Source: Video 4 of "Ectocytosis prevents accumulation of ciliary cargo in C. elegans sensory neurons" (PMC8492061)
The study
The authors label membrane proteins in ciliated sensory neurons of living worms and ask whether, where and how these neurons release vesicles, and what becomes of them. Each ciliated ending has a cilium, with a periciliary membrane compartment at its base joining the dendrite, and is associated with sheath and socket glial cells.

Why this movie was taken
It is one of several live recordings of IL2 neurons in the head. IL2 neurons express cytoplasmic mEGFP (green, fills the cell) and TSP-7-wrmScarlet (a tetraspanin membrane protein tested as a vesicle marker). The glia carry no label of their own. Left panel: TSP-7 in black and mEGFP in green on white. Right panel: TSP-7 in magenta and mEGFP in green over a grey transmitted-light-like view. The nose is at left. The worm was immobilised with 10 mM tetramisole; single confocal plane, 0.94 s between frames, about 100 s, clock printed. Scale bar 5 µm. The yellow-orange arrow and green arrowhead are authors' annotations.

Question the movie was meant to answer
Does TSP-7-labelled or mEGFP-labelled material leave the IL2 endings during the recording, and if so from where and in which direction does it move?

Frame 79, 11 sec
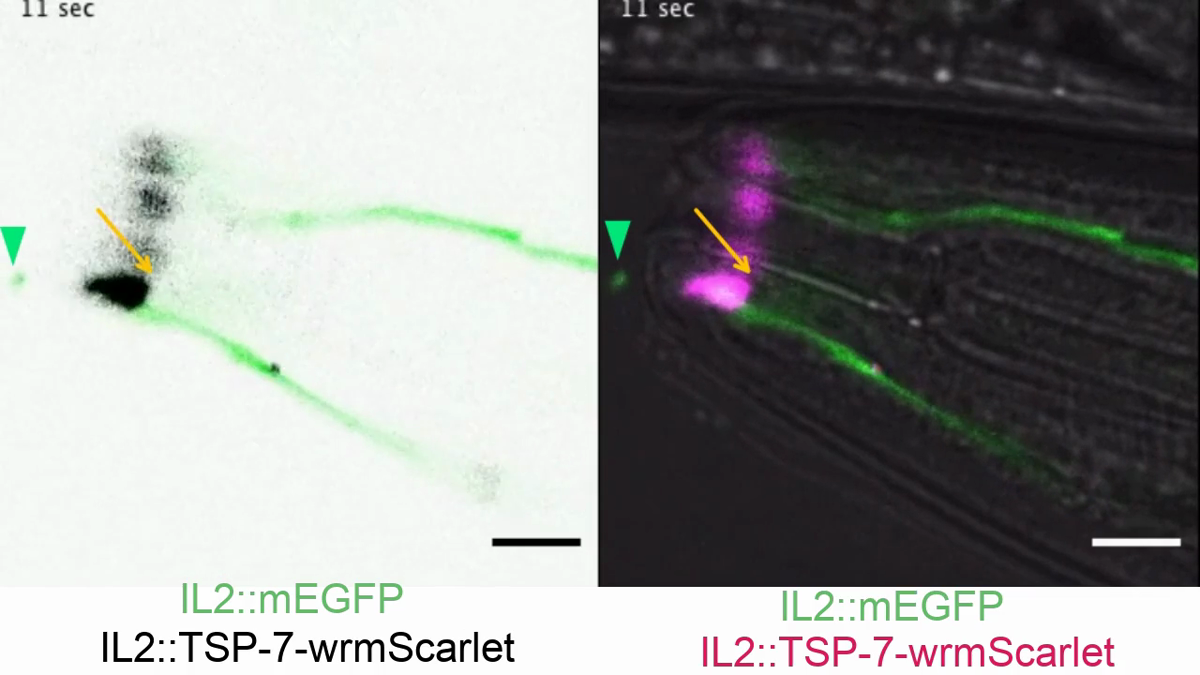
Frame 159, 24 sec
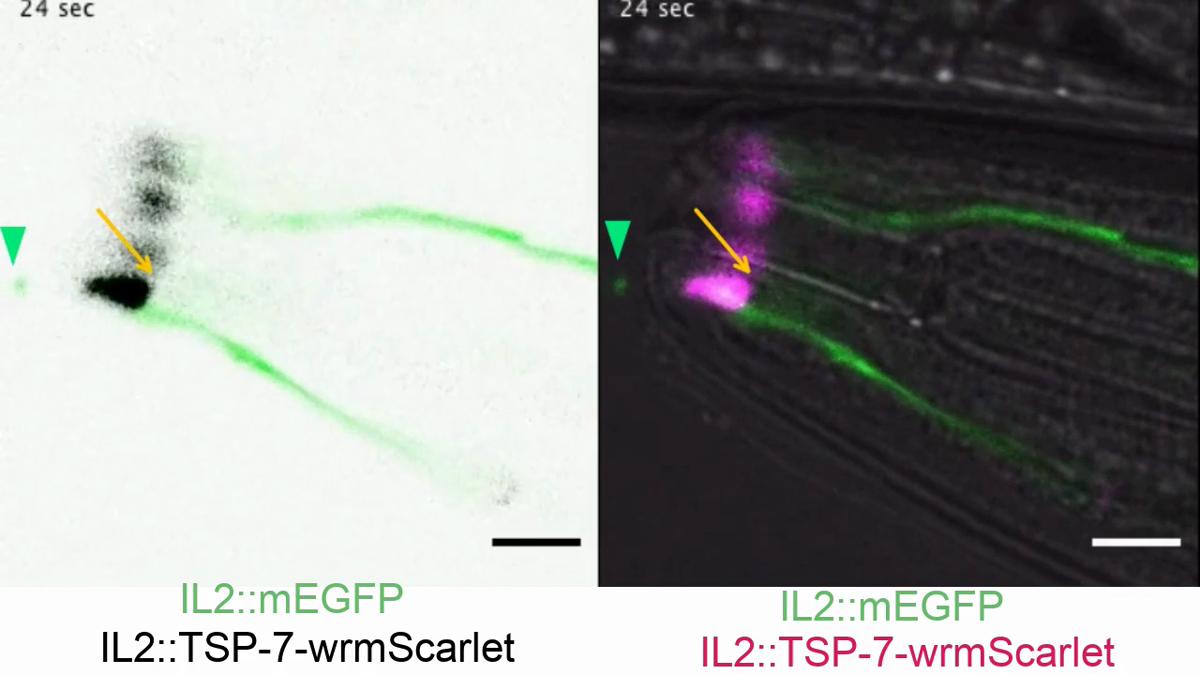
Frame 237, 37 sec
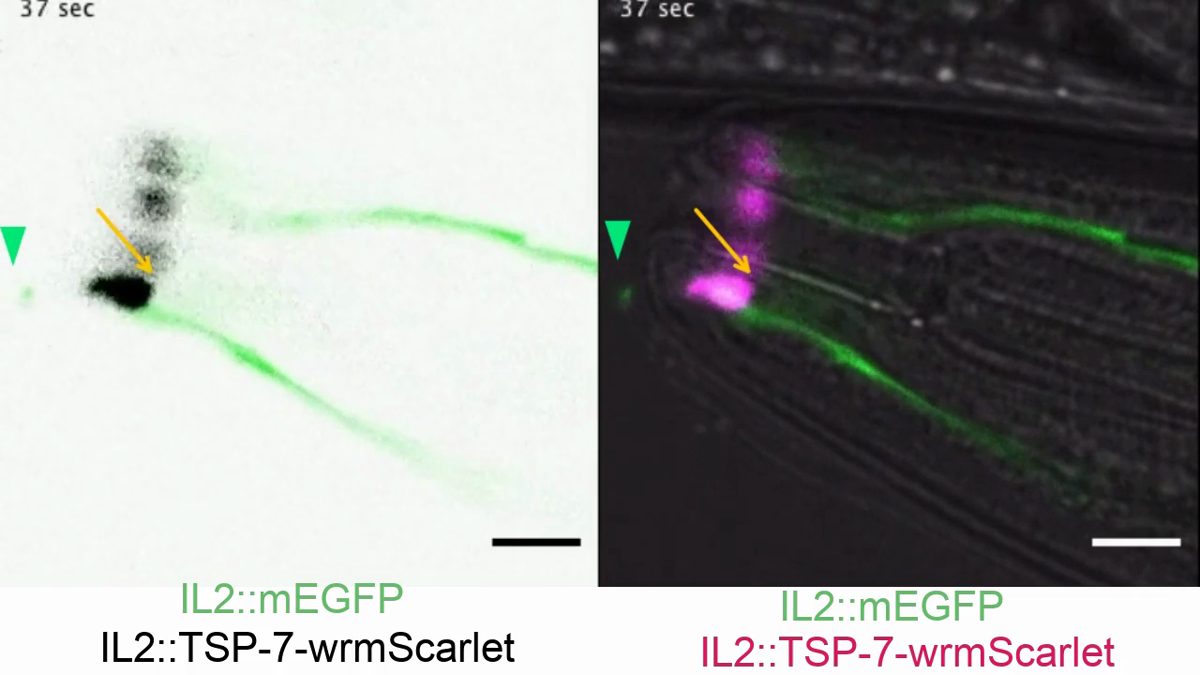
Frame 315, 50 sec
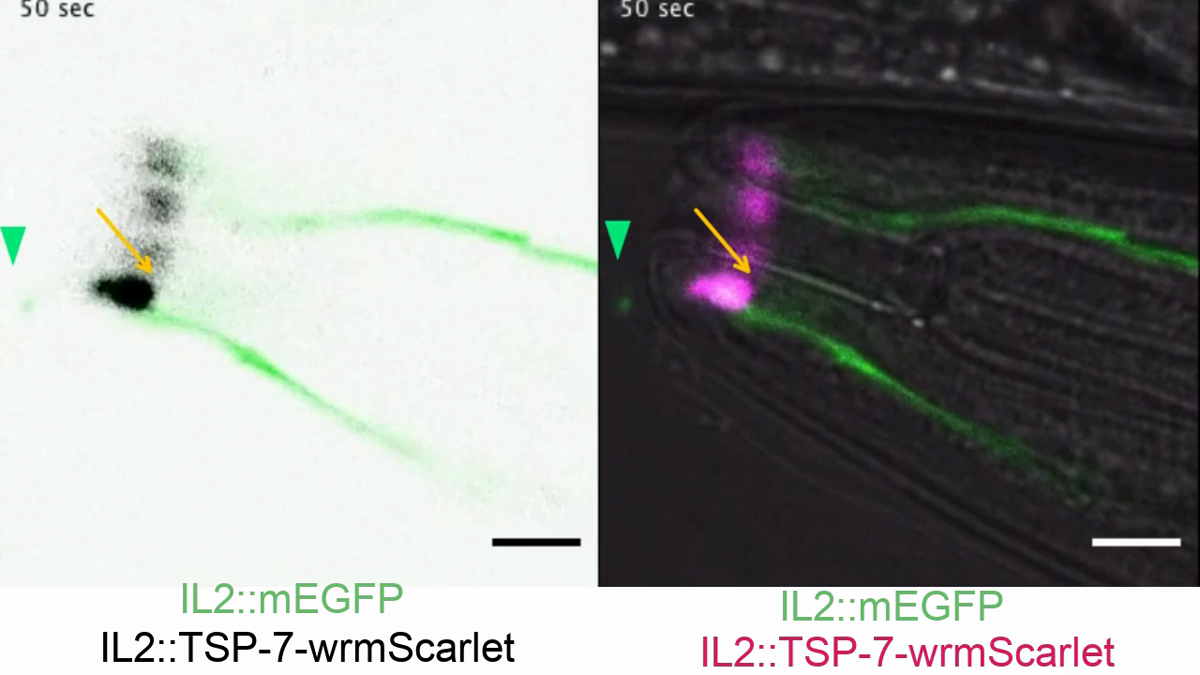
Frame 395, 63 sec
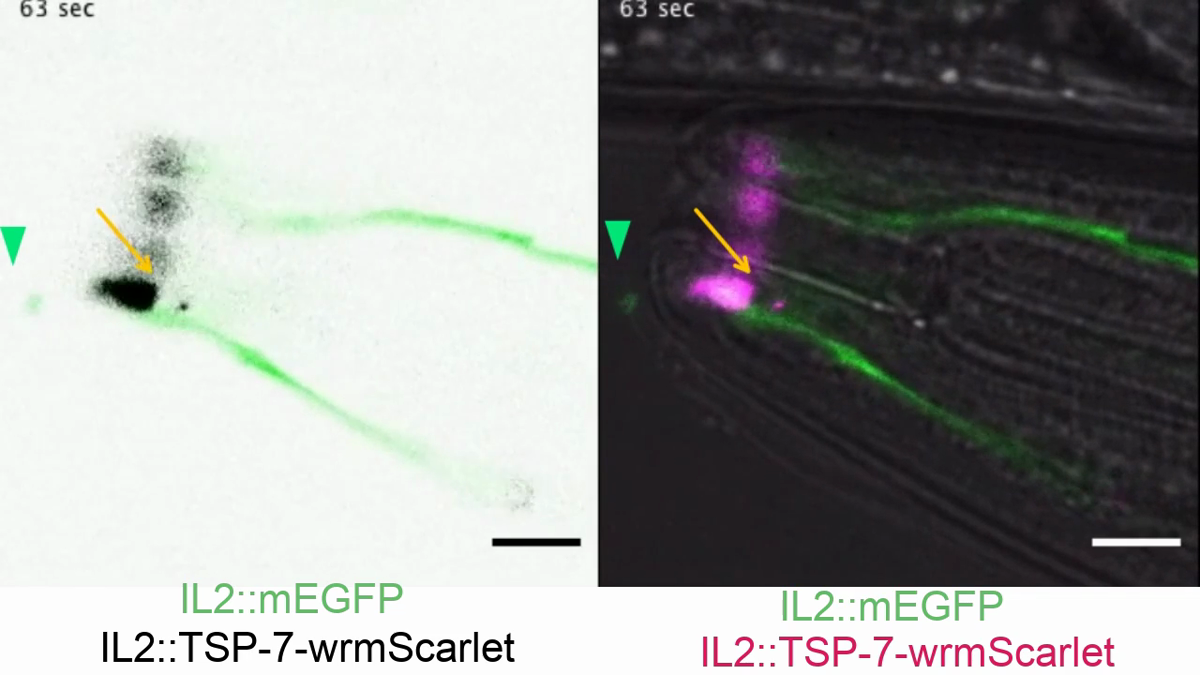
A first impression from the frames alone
Outgoing carriers are preceded by a brief bulge or spur at the same rear corner. Frames: at about 1 s (frame 18) a small pointed TSP-7 spur projects from the rear corner, and by 3 s (frame 35) a compact punctum stands a few µm behind. At 85 s (frame 525) the rear edge bulges and a punctum stands behind it by 86-87 s (frame 543). The earlier notes missed the 1 s spur. Inference: there may be one preferred exit site where a preloaded carrier is pulled out within 1-2 s, possibly by a motor or by glial engulfment, instead of slow budding. Docking of a carrier already hidden in the saturated signal would look the same.

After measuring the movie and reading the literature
Vesicles leave and enter one nerve-ending corner
In one worm, both labelled packets seen leaving a nerve ending show as a brief spur at one corner first, but a third packet travels inward and vanishes at that same corner, so the spur may just be the packet crossing the rim of an overexposed blob.

IL2 sensory endings are packed with the membrane protein TSP-7, and the authors propose that they shed it from their base into glia. The first reader saw a spur at the rear corner before a carrier appears and suggested a quick pull-out at a preferred exit. The tests that would show pulling or scission (unsaturated imaging, a glial marker, bleaching, mutants) cannot be run on this movie.

The spur is there in 2 of 2 departures caught from the start. At 1.2 s a half-micrometre point projects from the lower rear corner and one image later a separate punctum stands 0.9 um behind. At 85 s a smaller bulge does the same. In a band behind the ending, followed through 164 images, the three highest values are these two and one at 65.6 s; spur 2 is only modestly above the next value (3.9 against 2.5), and an outline measure does not single it out.

The third peak is a carrier arriving. It appears on the dendrite line at 54 s, runs forward, waits about three seconds and is lost from view at the same corner at 66 s. Merging and loss of focus look alike. All three tracks make a detour 1.6-1.9 um off the green dendrite, and one outgoing carrier doubles back first. So a corner signal is not specific to exit.

Nor must it be a budding stage. Pasting a free punctum two pixels outside the rim gives nearly the measured signal and a similar shape; four pixels inside it is hidden. That shows sufficiency, since I chose the offset. Against it, spur 1 is broad, and the punctum just after it is fainter than the pasted one, so focus or brightness changed. A brief neck is not excluded. I prefer a compact carrier crossing the rim of a saturated ending, about 65%. The detour without green favours glia, but these are unlabelled.

None of four other movies shows the spur: two are IL2 movies of tip release seen in sampled frames, one is too slow, and one shows slow, necked budding of another cargo.

Release at this site and flow to glia are the paper's own result, with an arrow on this corner; its figures of IL2 are static and its model draws outward traffic only. Fast glial removal is known for AFD, and two-way phagosomes in retinal epithelium. What remains is one inbound carrier in one worm, worth a look with a glial label.

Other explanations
Rivals 1 and 2 concern the spur's cause; 3 concerns which cell; they are not exclusive of one another.
1. Fast scission: the spur is the ectosome with its neck, pulled off in under about a second (about 25%). For: source paper reports basal ectosomes from this compartment; spur 1 is broad. Against: a neckless pasted punctum is enough, and an arriving carrier gives a similar signal.
2. A carrier already docked on, over or under the ending leaves, without new release (compatible with the best reading; about 50%). For: one carrier reaches the same corner about 19 s before the second departs, with comparable brightness (last inbound about 8,100-8,300; outgoing about 7,400-9,300). Against: the two are not shown to be one object, and nothing arrived before spur 1 in the 1.2 s recorded.
3. Neuronal vesicles, in this dendrite or an unfocused IL2 dendrite (about 30%). For: outer tracks lie on the green dendrite; single plane; no glial label. Against: 3 of 3 tracks leave the green by 1.6-1.9 um.
4. Noise, compression or movement (<5% for spur 1, about 10% for spur 2). Against: each is followed by a free punctum in the next image. For: spur 2 is z 3.9 against a background maximum of 2.5.

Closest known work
PMC8492061 (source, opened in passages): same movie and release site. Left over: one-image spur timing and the one inbound carrier.
PMC8079151 (opened in passages), nearest outside paper: AFD fragments separate at 0.8 events/min and travel down AMsh glia at about 1.05 um/s. Same: rapid directed removal from a worm sensory ending. Differs: other neuron, glia and compartment; retrograde only in what I read.
PMC8930850 (review, opened in passages): phagosomes of shed photoreceptor tips move both ways in RPE. Same: two-way phagosome motion. Differs: animal and cell; no docking corner in what I read.
PMC10023159, PMC11217292 (abstracts only): neighbouring cells or glia engulf worm neuron extrusions.

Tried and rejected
Edge-outline detector: contaminated by the arrow tip and lowest rows, and did not single out spur 2. Drop in ending area after departure: none for spur 1 (1415, 1445 before; 1421-1484 after), slight for spur 2 (1204-1227 before; 1152-1221 after), uninformative because of saturation. Video 5 kymographs: first covered by printed text, second without a clear departure from the rim. Video 3 kymograph came out blank; frames viewed instead. Same carrier in and out, by brightness: compatible, not diagnostic.

